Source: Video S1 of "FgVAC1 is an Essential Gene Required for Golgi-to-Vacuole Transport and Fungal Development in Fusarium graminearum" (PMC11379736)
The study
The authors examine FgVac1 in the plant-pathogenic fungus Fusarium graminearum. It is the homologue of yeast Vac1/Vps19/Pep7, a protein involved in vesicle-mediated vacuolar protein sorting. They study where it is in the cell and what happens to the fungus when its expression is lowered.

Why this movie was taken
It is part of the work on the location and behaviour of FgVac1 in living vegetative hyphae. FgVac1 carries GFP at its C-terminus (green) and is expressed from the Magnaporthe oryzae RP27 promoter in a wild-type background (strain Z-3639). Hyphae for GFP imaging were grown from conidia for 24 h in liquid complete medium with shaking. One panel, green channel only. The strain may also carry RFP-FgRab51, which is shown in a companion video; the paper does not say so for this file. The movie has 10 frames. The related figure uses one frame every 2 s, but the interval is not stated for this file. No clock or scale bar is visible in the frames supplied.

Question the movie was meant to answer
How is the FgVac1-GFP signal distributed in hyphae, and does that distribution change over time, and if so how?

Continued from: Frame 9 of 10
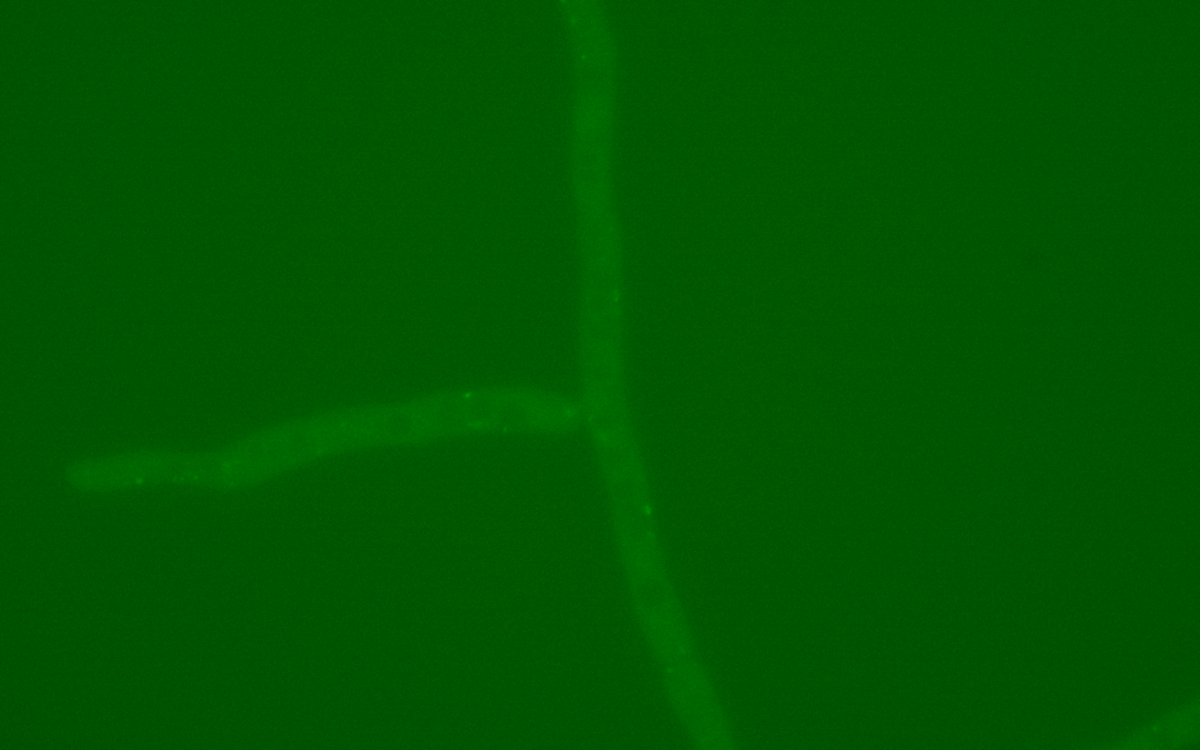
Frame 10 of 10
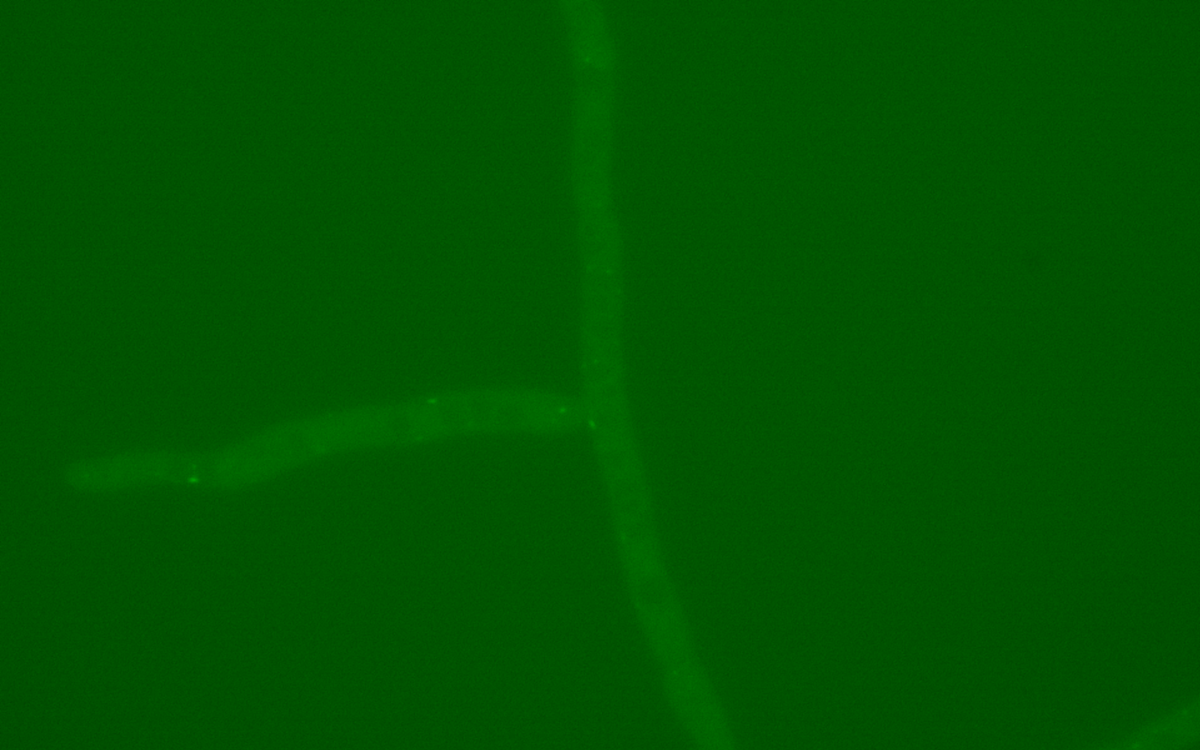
FgVac1-GFP structures keep switching direction without gathering at either end of the branch, as expected of endosomes driven by opposing motors. The mid-branch punctum now lies about three-quarters of a hyphal width tipward on the same edge and looks elongated, so if it is the same structure, its baseward run was brief. Near the tip, the leading punctum is gone and a bright spot sits where dim trailing ones were; the leader may have turned back, or those spots may have clustered or come into focus.

The branch-base punctum is sharp again in the same place, supporting a focus change last time and a structure that has stayed there throughout. A bright, elongated spot also occupies the neck. The blurred spot that lay just inside the trunk beside it is gone, which makes that a nearer possible source than the bright trunk spot two hyphal widths away, also gone; entry into the branch is not resolved. The elongated signal beside the vacuole-like compartment has disappeared, so any contact was brief. The compartments have stayed in place. The cytosolic pool has fallen to under half its starting brightness throughout both hyphae, which fits bleaching, but its pattern is unchanged: puncta rearrange within a stable cytoplasm, with their motors still inferred.

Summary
FgVac1-GFP is divided between a diffuse cytosolic pool and small puncta. By analogy with yeast Vac1, the protein would bind PI3P and active Rab5 on endosomes to help vesicles fuse. The companion video shows RFP-FgRab51 in this same hypha: in frames 1 and 2 about three quarters of clear FgVac1 puncta match a FgRab51 spot, against about a fifth to a quarter by chance, so most are probably early endosomes. The interval is not stated; at the related figure's 2 s, the ten frames span about 18 s.

In frame 1 puncta are scattered along the trunk and branch and cluster at the branch base. In frames 2-5 many change places from frame to frame, with apparent reversals and pauses, while the vacuole-like compartments stay put. In frames 6-8 the branch-base and near-tip puncta pause or creep while mid-branch puncta change places, and in frames 9-10 positions shift both tipward and baseward. This fits short, opposing motor-driven runs better than streaming, though motors and tracks are unseen.

The cytosolic haze falls steadily to about 45% of its starting brightness in trunk and branch alike, as bleaching would cause. Faint puncta are therefore harder to see late on, but the number standing out clearly against the haze does not decline.

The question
FgVac1-GFP is both cytosolic and punctate, and the puncta redistribute quickly within an otherwise stable pattern. Frame 1 shows the distribution clearly: haze through both hyphae, excluded from round compartments whose rims are not labelled. Most of these contain RFP signal in the companion video, so they are probably vacuoles. Comparing frames 1, 3, 6, 8 and 10 shows that most puncta change places while one just inside the branch base stays.

The movie answers the question well for distribution and for the fact of change. Direction, speed and reversals remain uncertain because puncta can leave focus and cannot be followed securely between frames. On its own it does not identify the puncta; the companion marker does that for most of them.

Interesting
1. Some FgVac1 puncta stay while others move. One just inside the branch base is there in all ten frames, within about a fifth of a hyphal width, and a faint one beside a vacuole-like compartment stays through frames 3-7; FgRab51 spots lie at both places in frames 3-6. They may be endosomes maturing, docked near a vacuole or held at a septum or microtubule end. Confidence is high that these sites are occupied, low on cause. Faster imaging with tubulin, septum and vacuole-membrane markers would test this.

2. The last two or so hyphal widths of the branch hold almost no clear FgVac1 puncta until frame 9, yet the companion video shows several FgRab51 spots there in frames 1-4. Perhaps newly formed endosomes carry Rab5 before they recruit FgVac1, or FgVac1 is too sparse on them to see. The branch end does not visibly advance, so this need not describe a fast-growing tip. Confidence is moderate for the difference, low on why. Simultaneous two-colour imaging with a PI3P probe would help.

3. A spot comes and goes in the branch neck (clear in frames 1-4, 6 and 10; faint or absent in 5 and 7-9). Endosomes may pass between trunk and branch there, but no crossing is resolved. Confidence is low. Photoactivating the label in the trunk and watching for its entry into the branch would test this, as would microtubule depolymerisation.

